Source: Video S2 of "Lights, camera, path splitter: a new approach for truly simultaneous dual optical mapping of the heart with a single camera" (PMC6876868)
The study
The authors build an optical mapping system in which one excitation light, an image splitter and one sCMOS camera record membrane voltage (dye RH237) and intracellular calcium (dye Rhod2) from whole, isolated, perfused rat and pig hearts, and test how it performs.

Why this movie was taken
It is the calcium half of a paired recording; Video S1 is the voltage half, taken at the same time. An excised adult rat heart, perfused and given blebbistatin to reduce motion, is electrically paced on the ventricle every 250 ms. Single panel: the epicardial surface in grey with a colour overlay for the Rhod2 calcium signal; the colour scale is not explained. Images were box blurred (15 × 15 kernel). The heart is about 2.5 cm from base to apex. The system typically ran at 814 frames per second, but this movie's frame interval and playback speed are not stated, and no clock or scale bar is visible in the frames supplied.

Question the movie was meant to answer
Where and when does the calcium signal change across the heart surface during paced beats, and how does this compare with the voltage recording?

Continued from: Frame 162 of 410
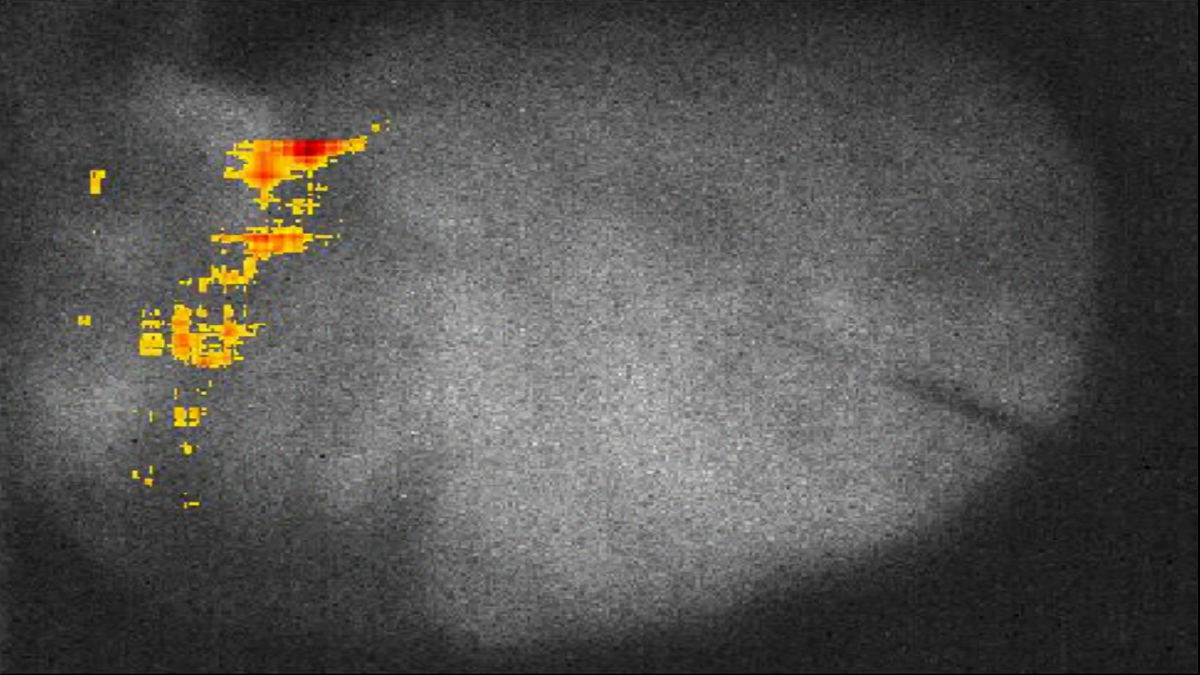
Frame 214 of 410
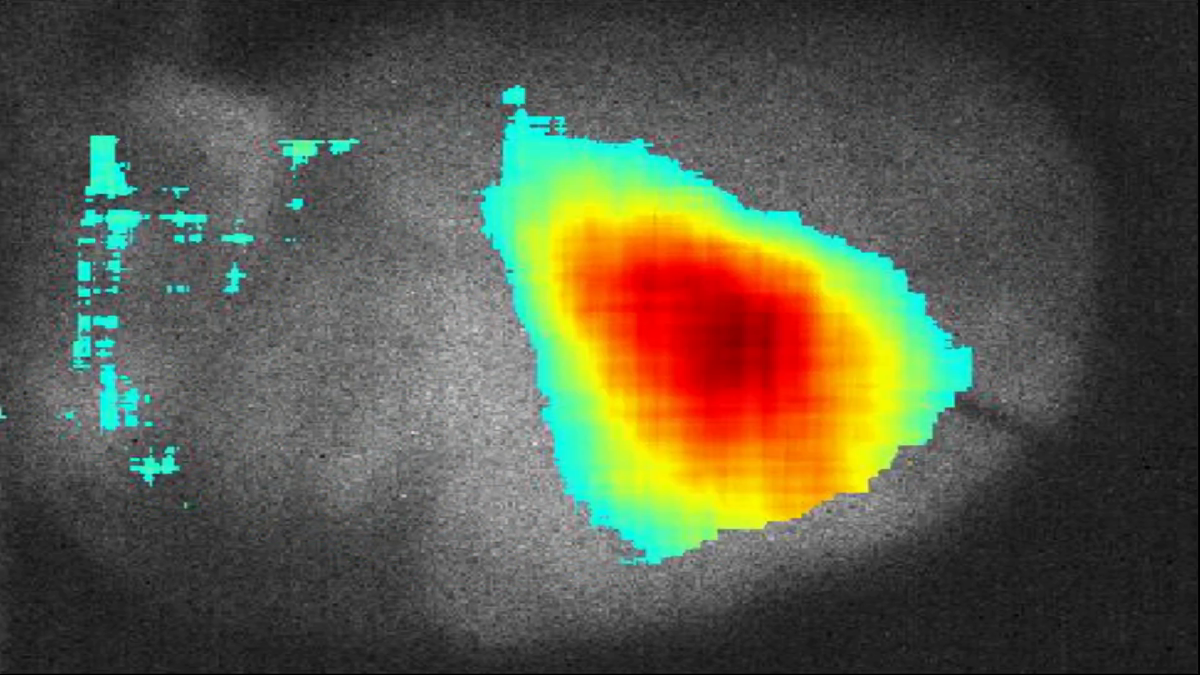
The ventricle completes one paced beat, the atria follow, and the next ventricular transient is now caught early in its rise. The first beat began as a small oblique oval at the centre of the ventricle, spread over most of the ventricle within one frame and reached basal muscle and the apical flank within two or three. The new beat comes about 41 frames later, so capture holds.

Rhod2 signal again peaks around the centre of the ventricle and falls off smoothly outward, while basal ventricle and the far apical edge stay below threshold. The outer myocytes have probably been activated more recently and released less calcium so far, although blur broadens this gradient. During the preceding recovery, roughly this same region lost signal first. Ranking highest early but lowest late supports early activation and early recovery, and weakens my alternative of poor dye loading.

In between, the atria again rose to a core beside the groove at a similar delay, further favouring retrograde conduction without excluding a near-matched sinus rhythm. Their later patchy widening stays within a narrow rank range, so probably reflects noise or motion.

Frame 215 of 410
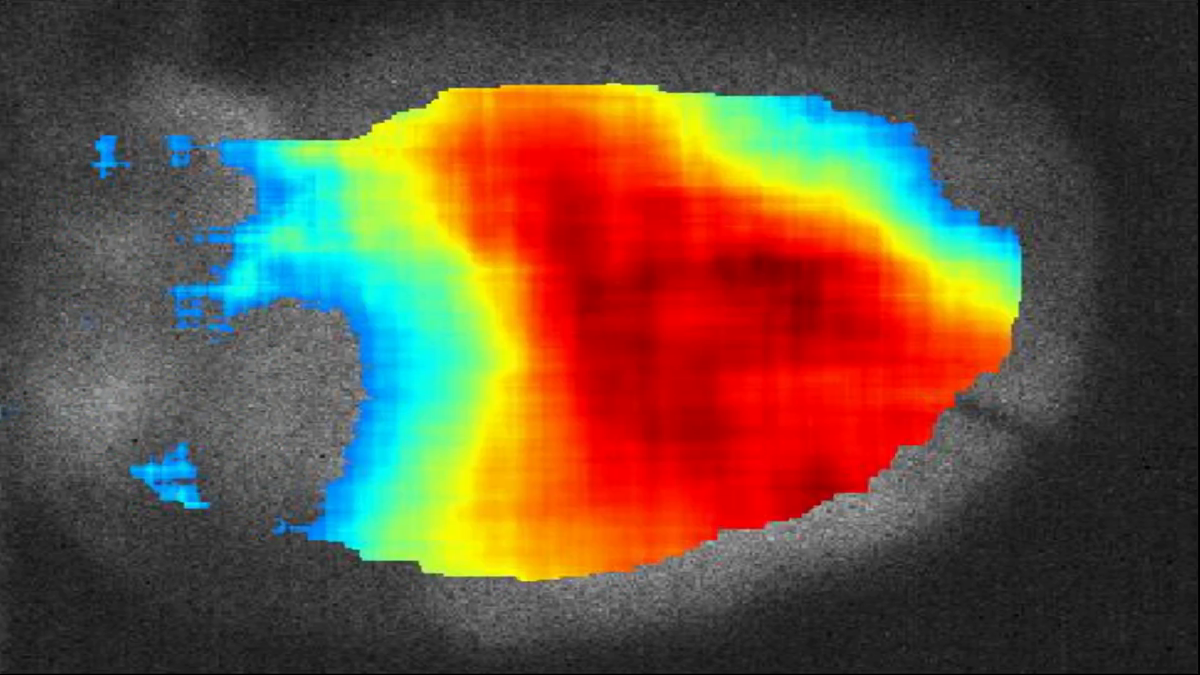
The ventricle recruits its late myocytes within a single frame, about 6 ms on the earlier estimate, as basal muscle joins the transient and releases its own sarcoplasmic reticulum calcium. The Rhod2 edge advances roughly 4 mm toward the base if the heart spans 2.5 cm, or about 0.7 m/s. That suits gap-junction conduction, but it is only a rough figure because a threshold edge also depends on signal strength.

The early peak flattens into a broad plateau as its neighbours catch up. The lowest displayed rank falls, so with a fixed cut-off the maximum is still rising. Probably the first cells are nearing the end of release while the outer cells are still in their upstroke.

Spread is uneven: one side of the basal ventricle reaches toward the groove while the other stays below threshold, and one apical flank trails. Fibre direction could explain this, though curvature or dye loading could too. The atria show only fragments, so they have not yet followed.

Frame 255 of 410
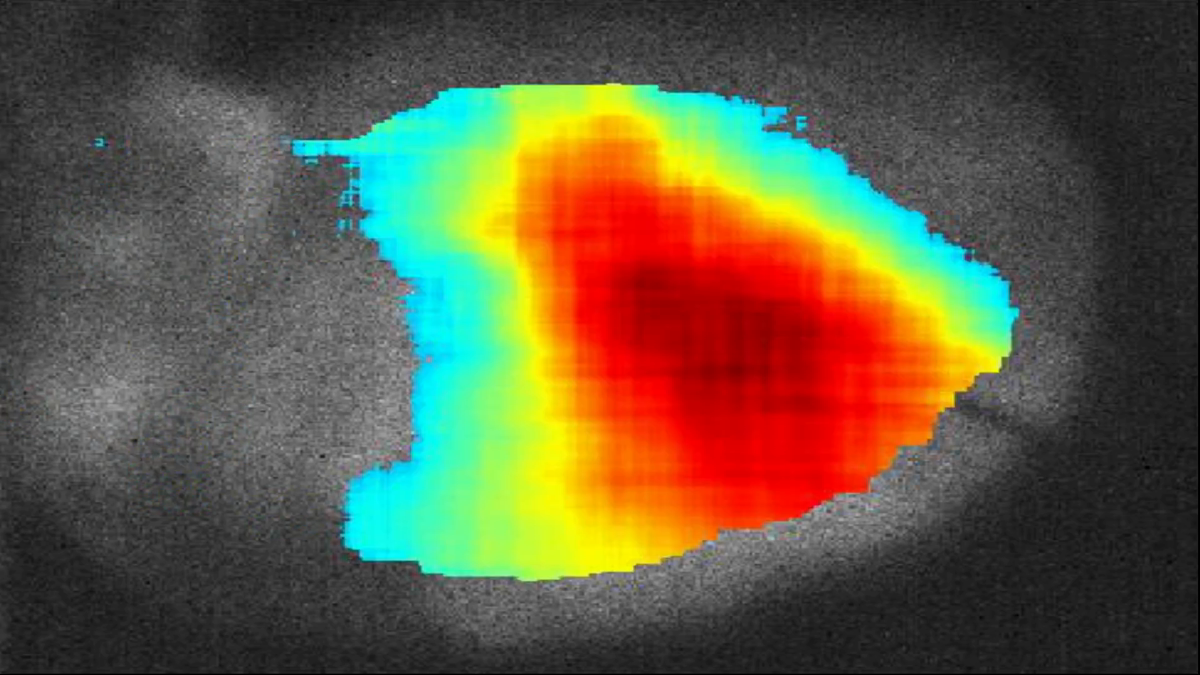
The ventricle completes another cycle and is caught again during its upstroke, with calcium highest around the centre of the ventricle while basal muscle has only begun releasing. Capture appears to hold, and the same flank near the apex trails again.

The basal Rhod2 edge now lies short of its last position, and the lowest displayed rank is higher, so with a fixed cut-off the maximum is lower. Slower conduction could explain this, but an earlier sampling phase is simpler. The beats so far recur every 40.4 frames on average, so sampling 40 frames later catches this one roughly 2 to 3 ms earlier in its rise. That period also fits a movie showing every fifth camera frame at 814 frames per second.

In between, only basal and apical ventricular margins outlasted the rest, then the atria filled with signal up to the oblique groove and faded. This order again favours conducted atrial activation, but the later basal flickers show no spread and probably reflect noise or motion.

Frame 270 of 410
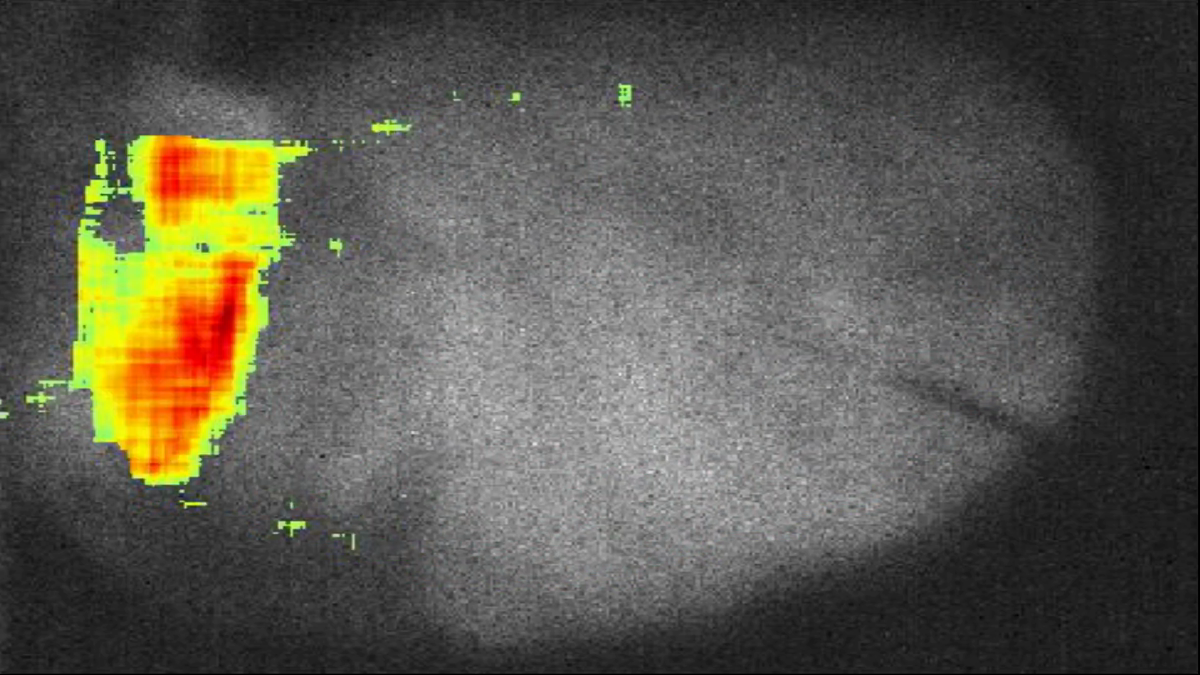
The ventricle finishes its upstroke and recovers in activation order, then the atria fire and begin to fade. Within about 12 ms on the earlier estimate, the early region at the centre of the ventricle goes from highest to lowest rank, as basal muscle and the trailing apical flank take over. Late cells reaching their peak explain part of this, but the early region drops out entirely soon afterwards. That is fast for SERCA, which again suggests a cut-off or a filter that emphasises change.

About 65 ms after the ventricular upstroke began, Rhod2 signal rises on one atrial side and its peak crosses to the other, about 6 mm away, in two frames. That is roughly 0.5 m/s, which suits conduction, though two frames make it a coarse figure. A patch lingering on the far side beforehand ranks low as this wave starts, so it is probably late ventricular muscle or motion rather than the atrial origin. The sideways entry does not distinguish retrograde nodal conduction from a sinus beat.

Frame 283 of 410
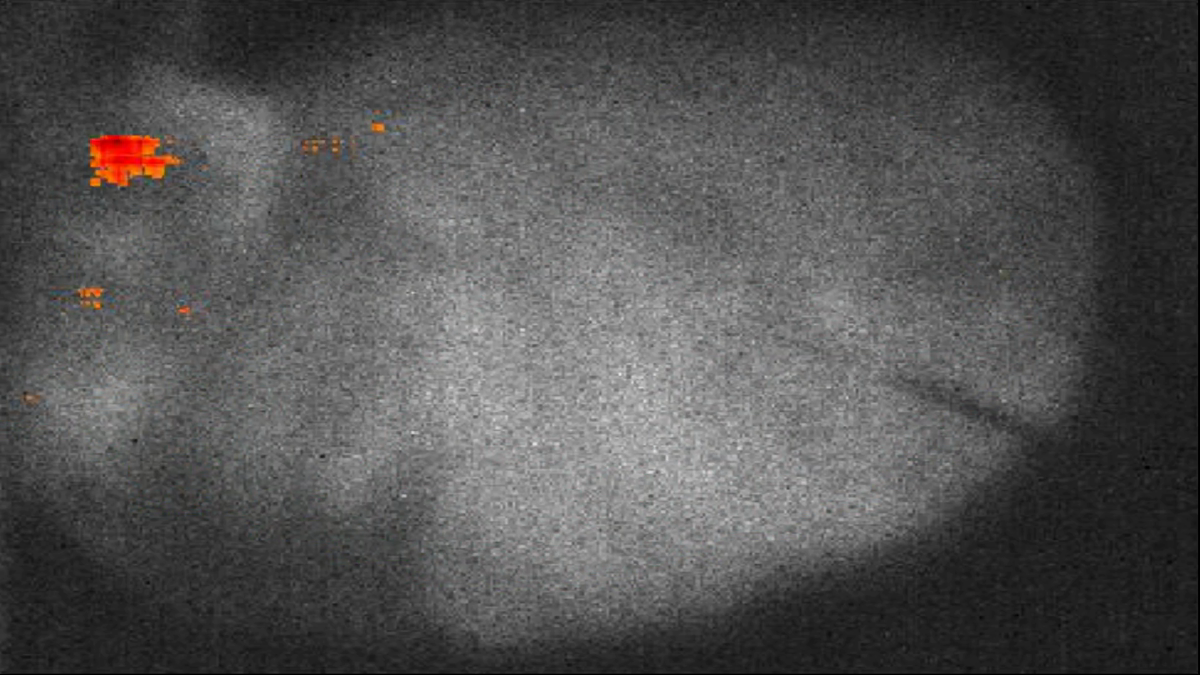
The atria finish their transient, their myocytes probably taking calcium back through SERCA and extruding the rest by sodium-calcium exchange. Recovery is uneven: Rhod2 signal leaves the outer atrial wall first, holds beside the atrioventricular groove for about four frames, then breaks into fragments. The groove-side muscle may have been activated later or released more calcium, but thicker tissue or stronger loading there would also keep it above the cut-off longer.

The broad signal shrinks to this core in roughly 25 ms on the earlier estimate. Atrial myocytes may clear calcium faster than ventricular ones, but the ventricle also drops out within a few frames here, so the display's cut-off or filtering probably sets much of this speed.

The later patches jump between tissue borders and alternate between upright and sideways strips, which points to small movements or noise rather than conduction. The ventricle shows no extra focus, and the next paced beat is due in about 12 frames.

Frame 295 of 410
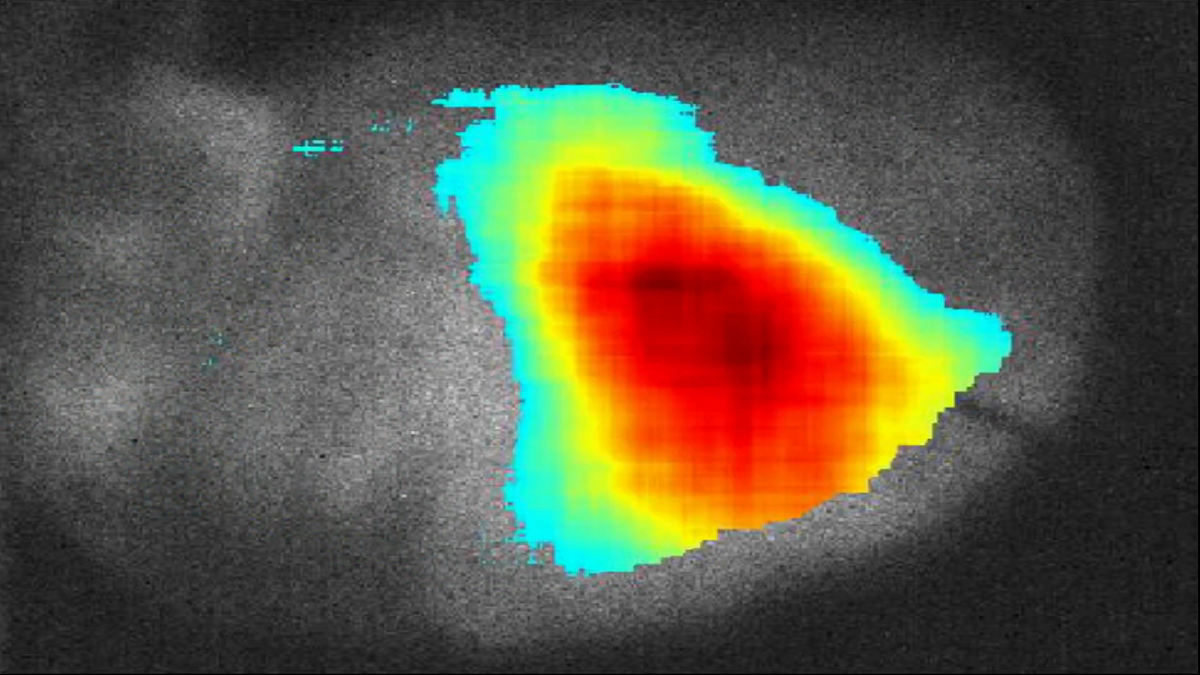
The ventricle captures the next paced stimulus on schedule and is caught early in its upstroke. Its wall stayed quiet until a small focus appeared at the centre of the ventricle, beside the tip of the tapering dark line that is probably the pacing electrode. Within another frame (about 6 ms on the earlier estimate), Rhod2 signal filled the region around it. Basal muscle and the trailing apical flank remain below threshold, probably because their action potentials have not arrived or their sarcoplasmic reticulum has only begun releasing. This beat, 40 frames after the last upstroke, shows less basal recruitment. That fits a slightly earlier sampling phase, so slower conduction is not needed.

Calcium is again highest along an oblique axis, compatible with faster conduction along fibres. On the ventricular margin near the apex, signal stops abruptly at a high rank although tissue continues beyond; that is more likely an analysis mask than conduction block.

Before the beat, basal patches jumped without ordered spread, and a lone apical-edge spot vanished without recruiting neighbours, so neither suggests a propagated extra beat.

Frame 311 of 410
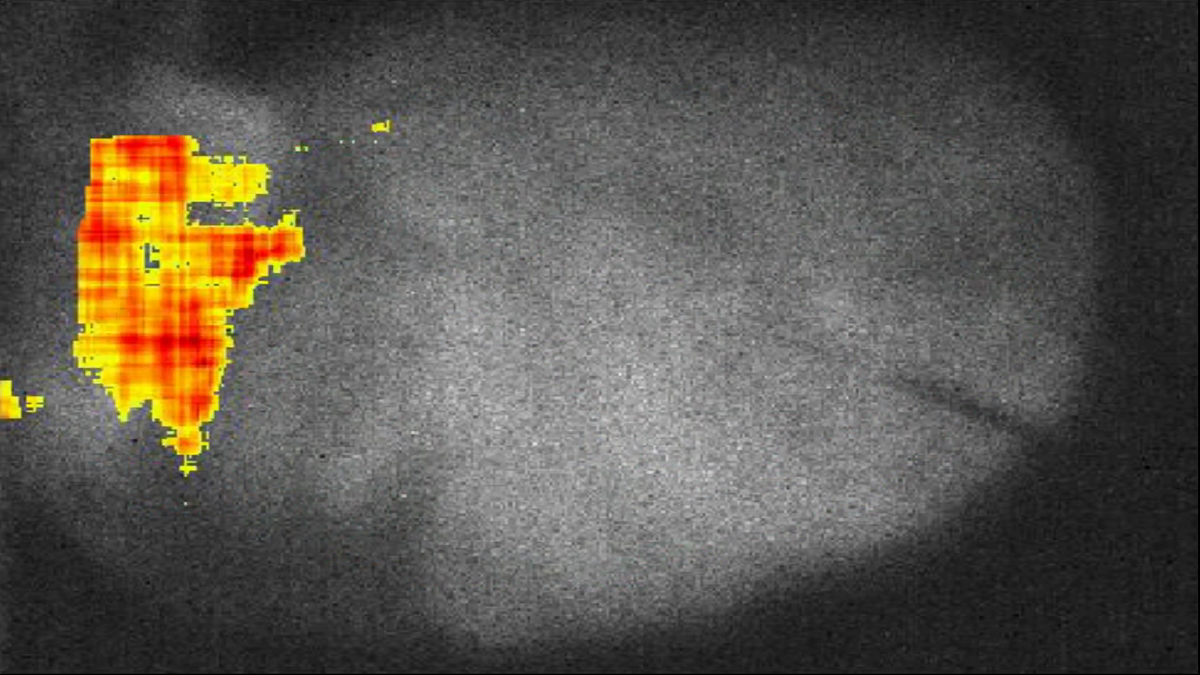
The ventricle completes its beat and the atria again follow, so one-to-one coupling holds. Basal muscle and the apical flank take over the highest ranks as the early region at the centre of the ventricle falls and drops out. Late ventricular Rhod2 signal then shrinks to a strip along the atrioventricular groove, probably the last-activated basal muscle, though boundary motion could add to it.

Atrial calcium rises beyond the groove about 11 frames after the ventricular upstroke, or 65 ms on the earlier estimate. Its peak shifts toward the trailing side by about 5 mm in two frames, roughly 0.4 m/s, close to the previous beat's 0.5 m/s. Two frames are too few for a precise speed, but the repeat supports conduction. Ranks then level out as the transient declines.

Atrial signal now withdraws from parts of the groove side and the trailing end while the outer wall persists. That weakens my earlier suggestion that groove-side muscle holds calcium longest; uneven clearance, noise or the analysis mask's straight borders could set this pattern.

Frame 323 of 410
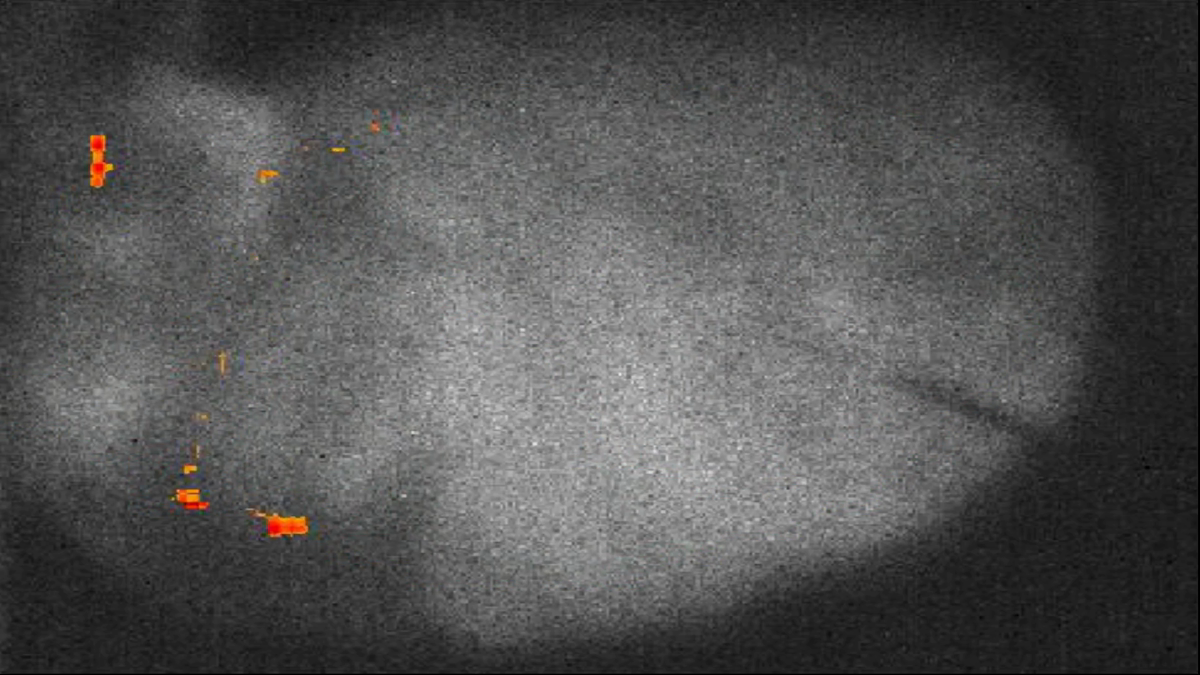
The atria end their transient and the whole heart settles into the pause before the next stimulus. Broad atrial Rhod2 signal collapses to fragments within two frames, about 12 ms on the earlier estimate. That is too quick for SERCA and sodium-calcium exchange alone, so atrial calcium was probably already near the cut-off, or the overlay emphasises change. The remnants include a strip on the groove side as well as a sliver of outer wall, so the outer-wall persistence I noted last time was not a lasting pattern.

About 24 frames (roughly 145 ms) after the ventricular upstroke, almost no tissue exceeds the cut-off, making this the quietest phase of the cycle. A strip then appears along the atrioventricular groove and breaks up two frames later without invading either chamber. Small movement of this boundary, perhaps during late relaxation, fits better than conduction. Isolated apical specks also recruit no neighbours, so nothing suggests a propagated extra beat; the next paced one is due in about 12 frames.

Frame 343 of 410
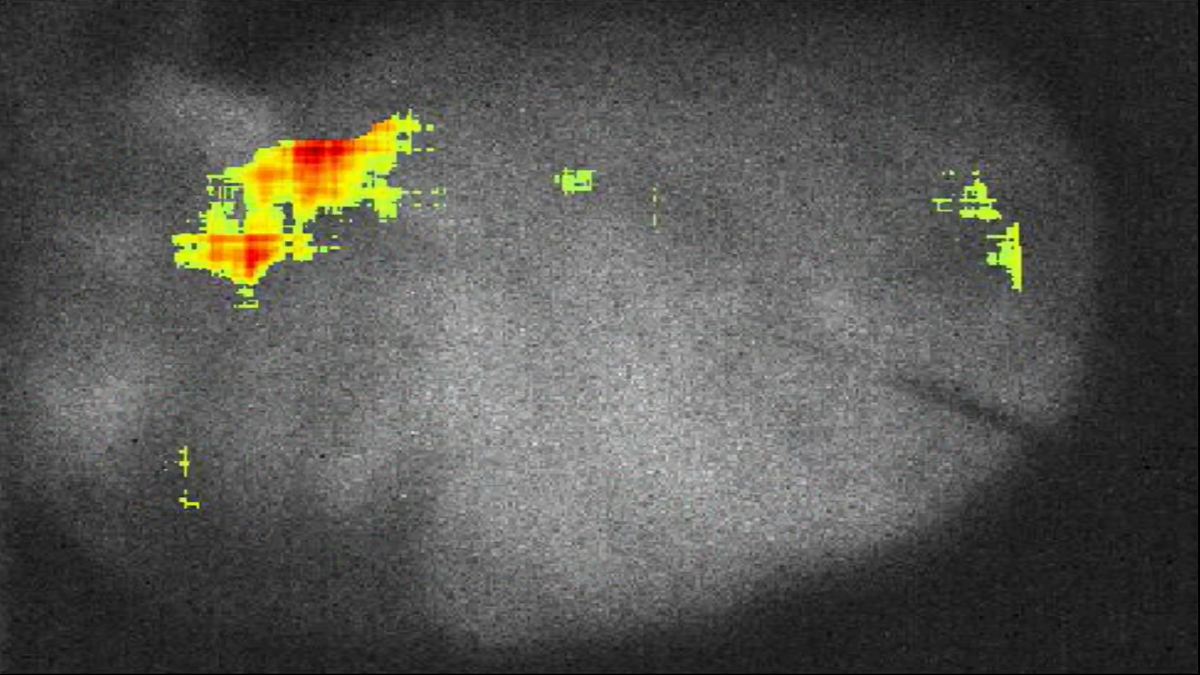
The ventricle captures another stimulus and is now well into recovery, with the atria yet to fire. This upstroke is caught 41 frames after the last, and basal muscle is somewhat further recruited. With a 40.4-frame beat, that samples it about 4 ms later in its rise, so unchanged conduction suffices.

About four frames later, the early region at the centre of the ventricle is dropping out, while the margins rank highest. Now Rhod2 signal remains mainly in a patch beside the groove and a thin piece of the trailing apical flank.

The apical remnant fits late activation and late recovery. The groove patch does not: that side of the base was recruited before the other side, yet outlasts it. My rule that recovery follows activation order was therefore too simple. Slower SERCA uptake there, a larger release, or boundary motion could prolong the signal. An early atrial contribution is possible, but this patch was already high during ventricular recovery; the atrial transient is due in about two frames.

